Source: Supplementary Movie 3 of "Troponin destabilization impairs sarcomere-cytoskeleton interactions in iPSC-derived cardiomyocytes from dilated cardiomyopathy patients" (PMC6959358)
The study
The authors differentiate human induced pluripotent stem cells (iPSCs) into cardiomyocytes and compare three genotypes: healthy controls, lines from dilated cardiomyopathy patients carrying the troponin T mutation R173W, and a line in which troponin T was targeted by CRISPR/Cas9 (a frameshift at exon 2, meant as a knock-out). They study sarcomere organisation, contractility and protein interactions.

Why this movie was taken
It is one of three movies, cited together, that show live cultures of the three genotypes after cardiac differentiation. The caption gives only the movie number and the frames carry no label. From the order in the text this is most likely the troponin T knock-out line, but that is not certain. It is a single greyscale transmitted-light view (it looks like phase contrast) of a dense cell layer, with no fluorescent marker. No drug treatment is mentioned for these movies. Frame interval, duration and scale are not given; many frames in the file are duplicates.

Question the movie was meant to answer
Is there any spontaneous movement in the differentiated culture, and if so, where and with what pattern?

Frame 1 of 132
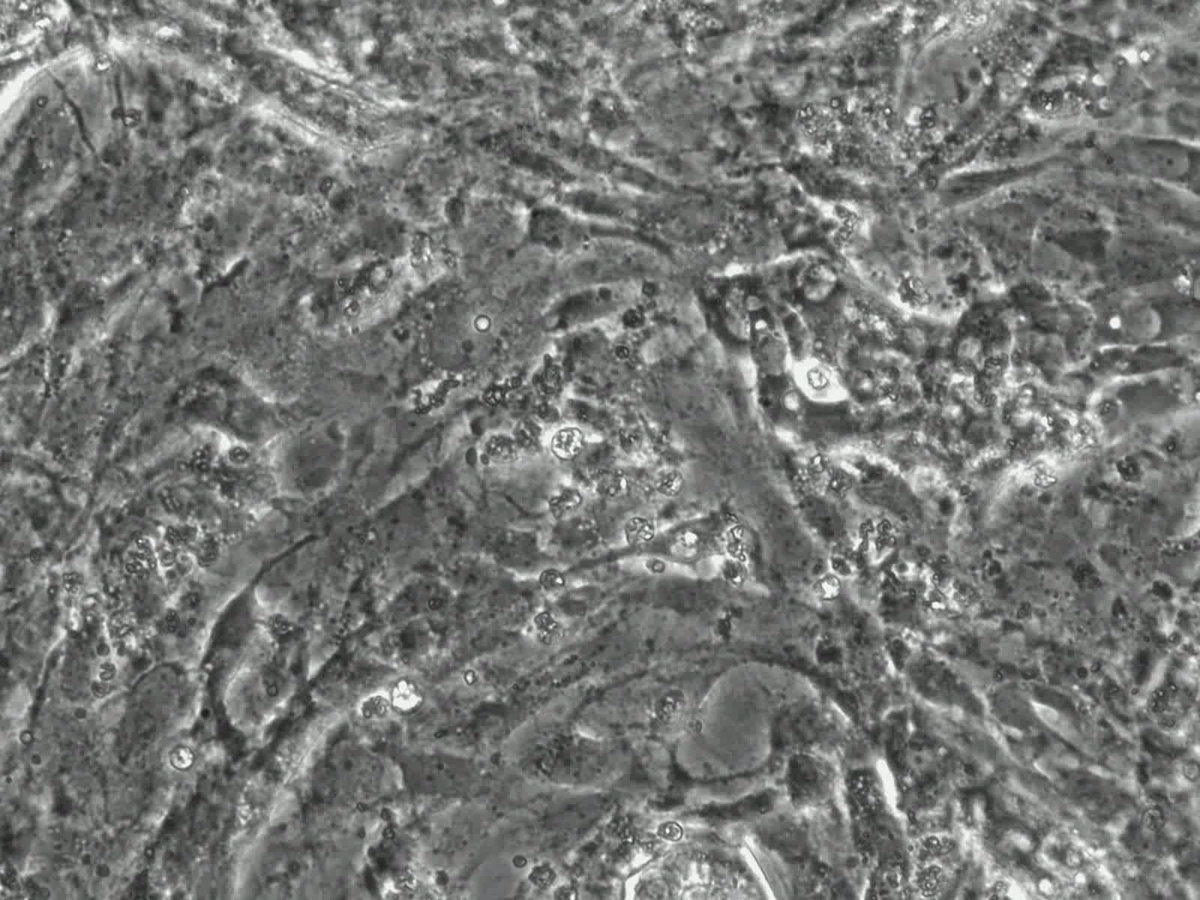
This culture is a confluent, mixed layer of cells left by cardiac differentiation of human iPSCs. Broad, flattened cells lie among elongated cells running in curved bundles, with granular clusters and rounded, refractile bodies, probably dying cells or debris, on or between them. Phase contrast alone cannot separate cardiomyocytes from the fibroblast-like cells that usually accompany them, and no sarcomeres are resolved here.

In a working cardiomyocyte, each action potential admits calcium, which triggers further release from the sarcoplasmic reticulum. Calcium binds troponin C, and troponin T, which anchors the troponin complex to tropomyosin, helps pass that signal along the thin filament so that myosin can pull on actin. Gap junctions spread excitation, so coupled cells normally twitch together and tug on their neighbours.

If this is the troponin T-targeted line, as seems likely, the movie tests whether any beating survives when that link is disrupted. Stillness would not by itself show electrical silence, since calcium cycling could continue without force, and it could also reflect few cardiomyocytes.

For now the layer looks intact and densely packed, but one frame cannot show contraction. The paired refractile bodies beside the spread cells could serve as passive markers: rhythmic, returning displacement would suggest a twitch beneath or nearby, whereas irregular jitter would suggest loosely attached debris.

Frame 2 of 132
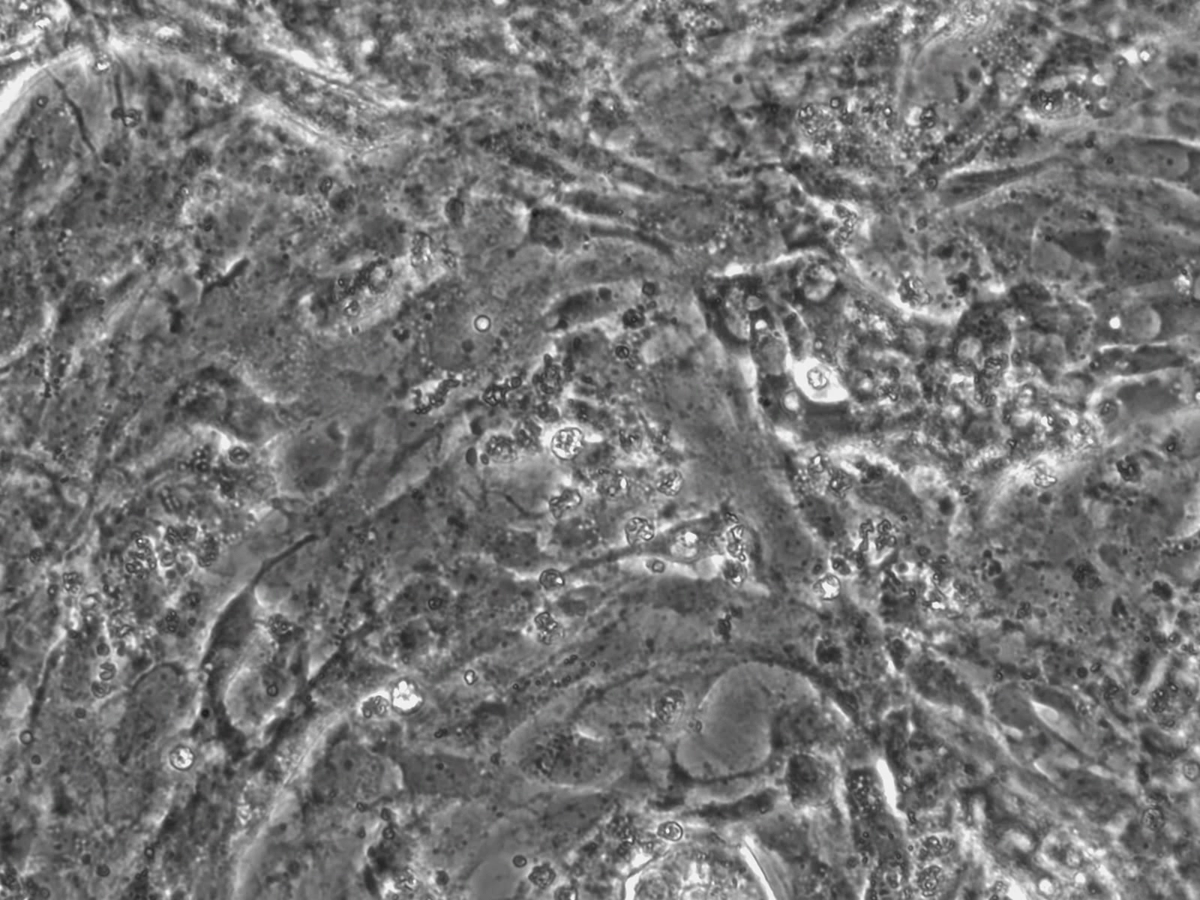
The cells show no detectable contraction between these two frames. The refractile pair, the long dark process beside the spread cells and the boundaries of the neighbouring flattened cells all keep their positions and spacing, so nothing beneath or next to them has shortened enough to drag them. Small dark granules in the cytoplasm look crisper only because video compression eases after the first frame; they have not appeared or moved.

This says little yet about whether the culture can beat. In other iPSC-cardiomyocyte cultures, spontaneous beats are often separated by a second or more of rest, and these neighbouring frames may be a tiny fraction of that, or even duplicates of one exposure. The stillness therefore fits a resting interval between beats just as well as cells whose thin filaments cannot turn calcium into force, or a field with few cardiomyocytes.

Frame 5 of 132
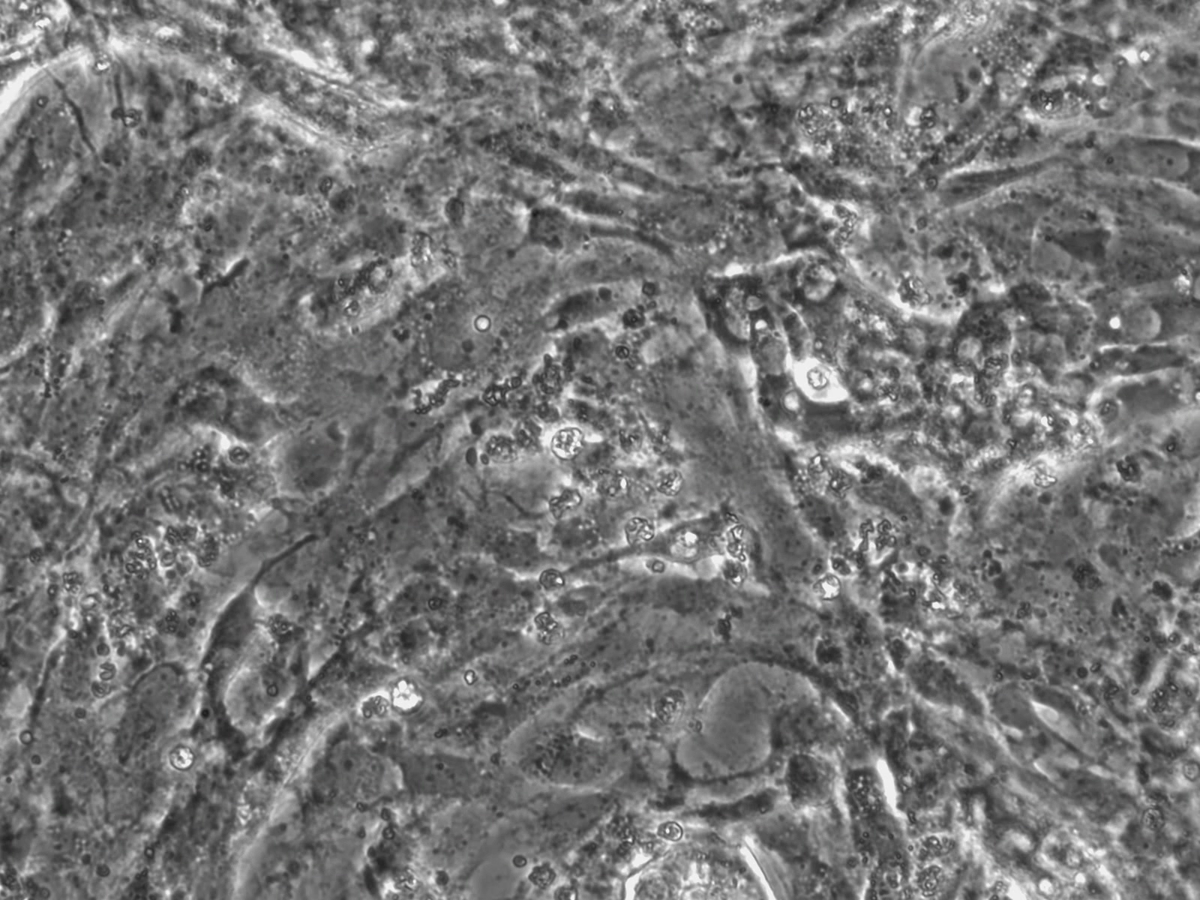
The cells still show no contraction. The large smooth, spread cell, the arched bundle of elongated cells around it and the thin process crossing toward the granular clusters all keep their outlines and spacing. Cells in a confluent layer are joined to one another, so a strong twitch should displace its neighbours and the bodies resting on them, although a weak or isolated cell held by a stiff layer might shorten too little to see. No coordinated pull is visible here.

The one difference is in the brighter refractile body of the pair, which lies over by about a hundredth of its width while its partner and the layer around them stay put. Its rim and lobes are displaced together, which fits slight rocking of a loosely attached dying cell or debris better than shortening of the cells below.

The interval may still be too short to include a beat, so this stillness cannot yet distinguish a pause between beats from thin filaments that fail to activate, absent excitation or a scarcity of cardiomyocytes.

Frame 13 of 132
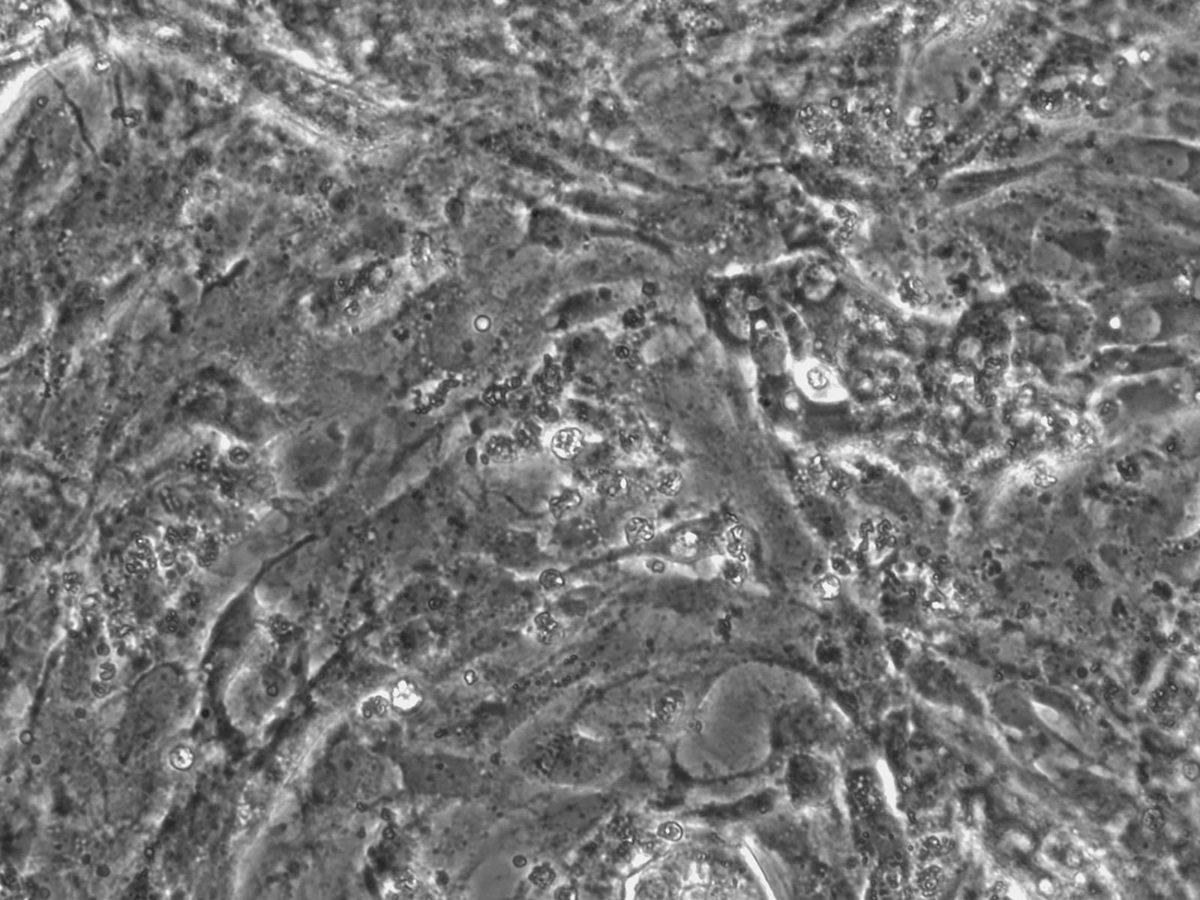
The cell layer remains mechanically quiet: the spread cells, the dark process and the elongated bundles hold their positions, with no shortening or passing tug. The interval adds only one new exposure, reached early and then repeated, so it offers a single further chance to catch a beat.

The one local change is a barely detectable nudge of the brighter refractile body, well under a hundredth of its width, in which rim and bright lobes move together while its partner and the cells beside it stay in place. This supports the earlier suspicion of jitter in a dying cell or cluster of fragments that rocks a little on a loose attachment. A twitch beneath should have carried both bodies and nearby granules together, so a contractile source is unlikely.

Passive motion of this kind needs no working sarcomeres, so it says nothing about thin-filament activation. Without a known frame interval, a long pause between beats remains possible.

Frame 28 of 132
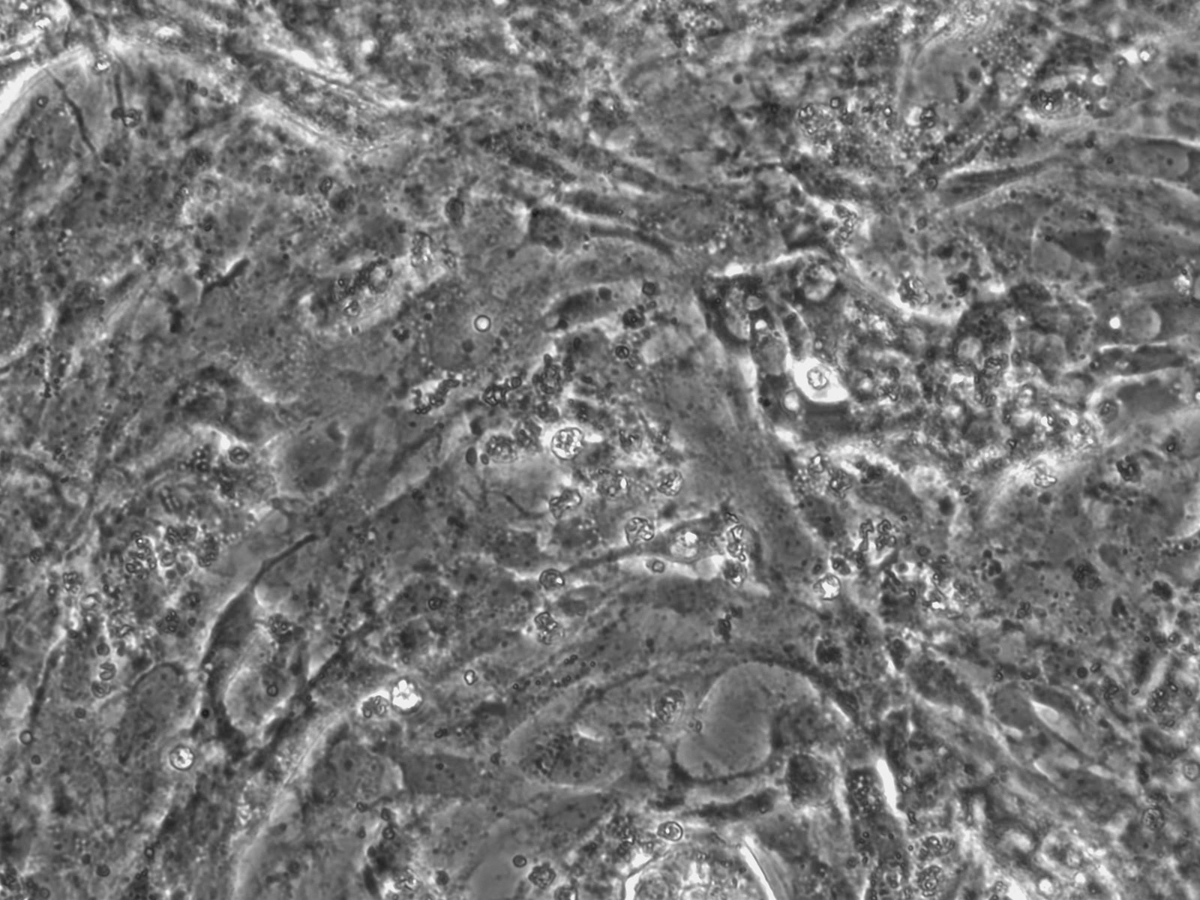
The culture still shows no contraction. The spread cells, the dark tapering process and the granular clusters keep their positions. Although the stretch is longer, the file repeats one exposure until the new view at frame 28, so it adds one sample of the cells rather than a continuous watch for shortening and return.

Only the brighter refractile body changes. The whole body, rim and lobes together, has moved about one to two hundredths of its width alongside its partner, while the partner and the underlying cells stay put. This fits passive rocking of a loosely attached, probably dying cell, and makes a twitch beneath it less likely.

The margins of the cells are equally unchanged. Spread, fibroblast-like cells in other cultures usually ruffle or creep over minutes, so the views may lie only seconds apart, but with repeated exposures this is a guess. Stillness therefore adds little against beating. It cannot show whether calcium is cycling without force, as a troponin T defect might allow, or whether contractile cells are simply scarce here.

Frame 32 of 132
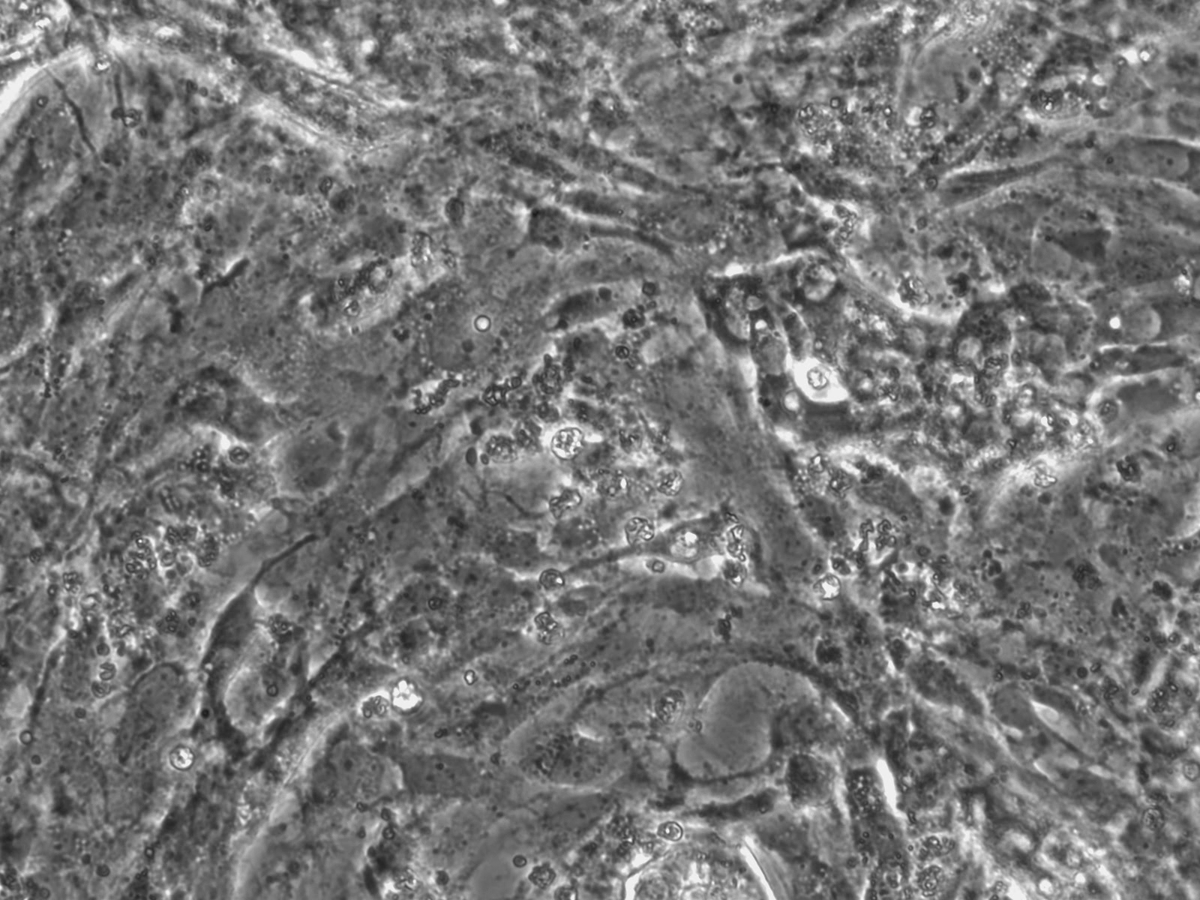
The brighter refractile body has swung back, by about one to two hundredths of its width, to near where it sat at frame 13, and it is the only thing seen to move. The dark tapering process, the spread cells beside it and the nearby granular clusters keep their outlines and spacing, so no cell visibly shortens or pulls on its neighbours. An out-and-back movement is what a beat would give a passive marker, but a twitch below should also have carried the attached partner and the granules around it, and these hold still. Rocking of a loosely attached, probably dying cell or debris fits better.

This short interval adds little evidence against beating. Because the file repeats many frames, it contains few independent views of the cells, and a brief twitch could fall between them. If cardiomyocytes are present, they may be resting between beats, unexcited, or cycling calcium without enough thin-filament activation to generate visible force; motion alone cannot separate these possibilities.

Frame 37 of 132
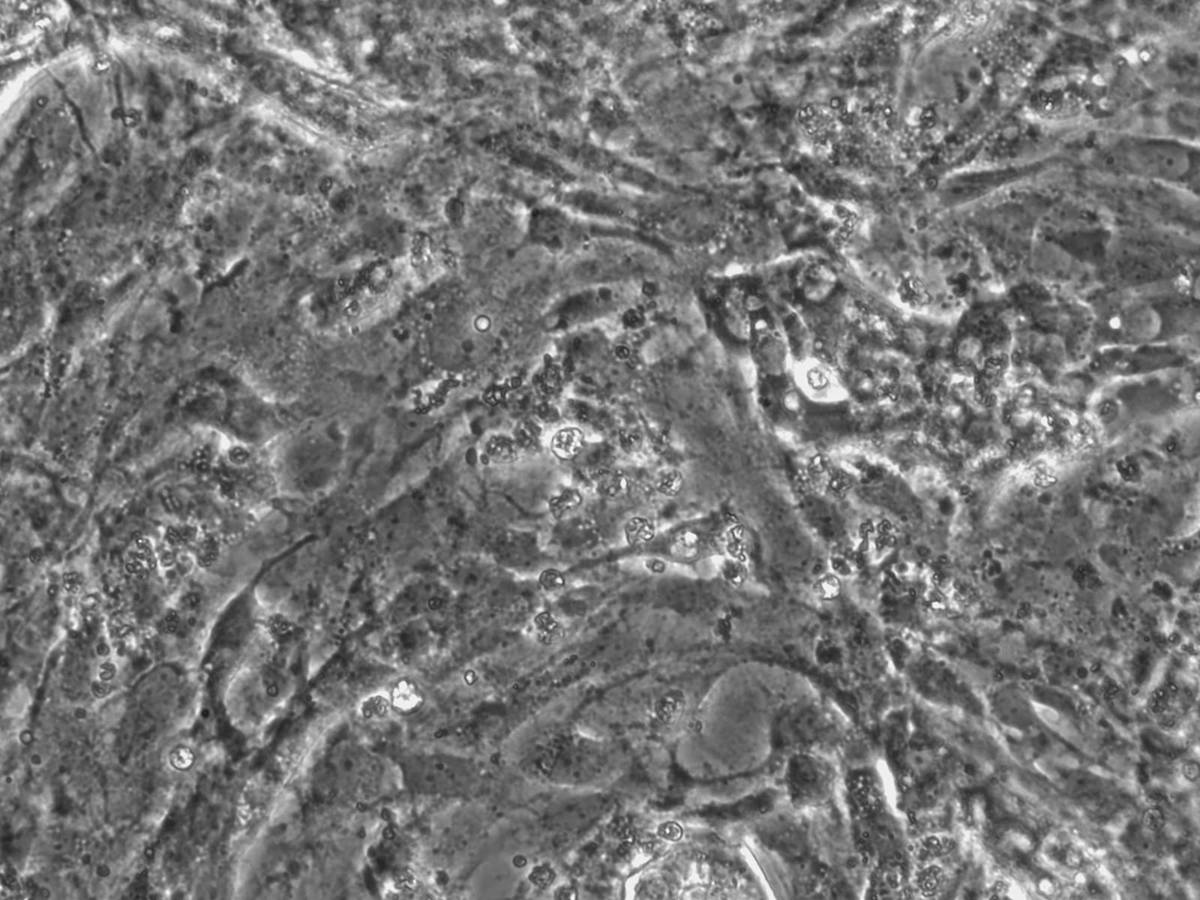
The cells again show no contraction, but this view is not a fresh look at them: it repeats the exposure that opened the movie, down to its fine grain. The dark tapering process, the spread cells and the granular clusters therefore match frame 1 because it is the same picture, and the brighter refractile body's return to exactly its first pose is not a movement that was watched.

Either the opening view was taken from this later moment or the recording jumps back here. The order of the views around this point is therefore uncertain, and the body's position cannot be read as a rhythm. Its swing between frames 13, 28 and 32 does not depend on this view and still supports passive rocking, since its partner and the cells below stayed put.

For the culture, this adds no independent chance to catch a beat. A pause between beats, missing excitation, failed thin-filament activation and scarce cardiomyocytes all remain possible.

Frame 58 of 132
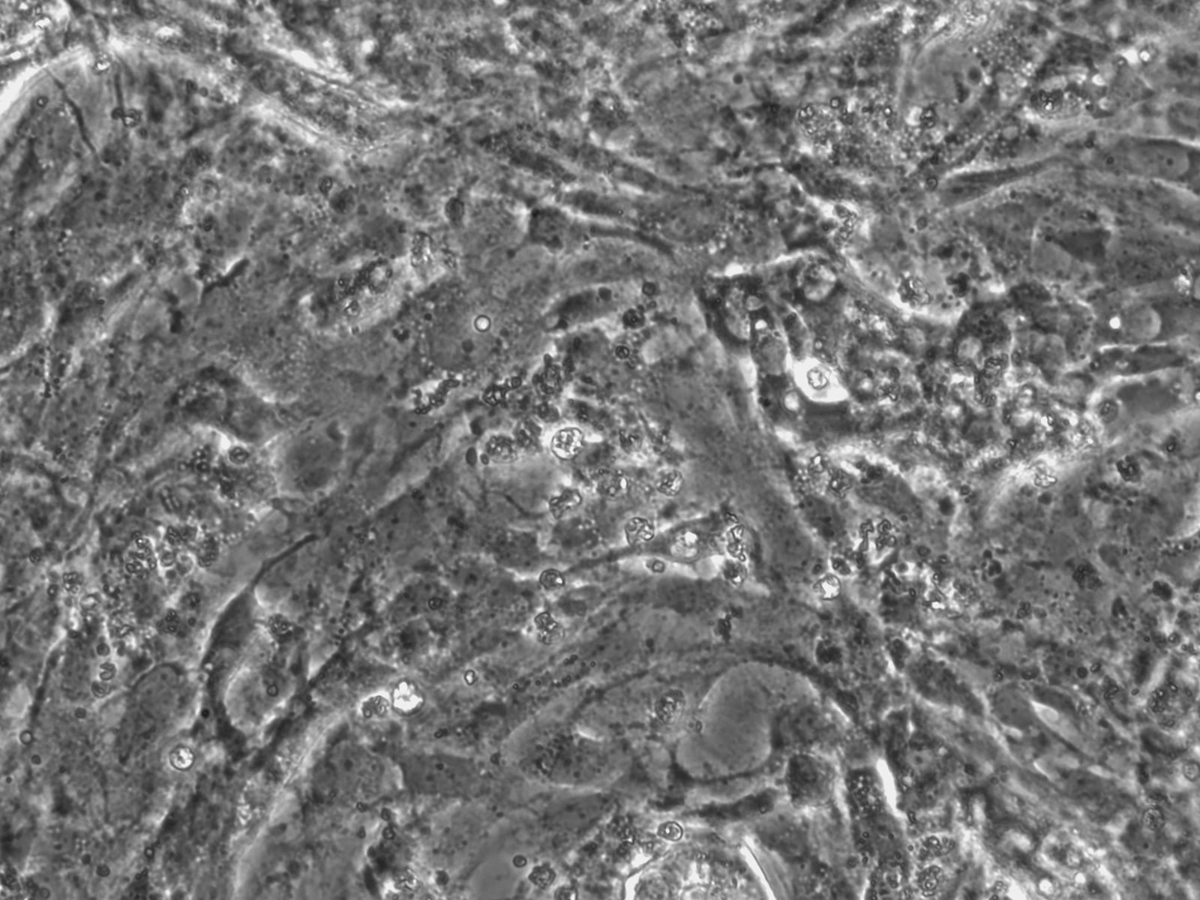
The cell layer still generates no visible contraction. The spread cells, the dark tapering process and the rows of granules within the elongated cells keep their positions, and no pull passes between neighbours.

The brighter refractile body has shifted by about three hundredths of its width, in the direction opposite to its earlier displacement at frame 28. It slides mostly alongside its partner rather than away from it, rim and lobes together, while the partner and the cells beneath stay put. The whole body probably rocks on a loose attachment, as a dying cell or debris pushed by thermal motion or small currents in the medium might. A shortening cell below should have dragged the attached partner and nearby granules too, so this is poor evidence for a twitch.

That the body moves at all shows that this view is a different moment from the last, though not how much time lies between them. The quiet layer still cannot separate failed thin-filament activation from absent excitation, a long pause between beats or scarce cardiomyocytes.

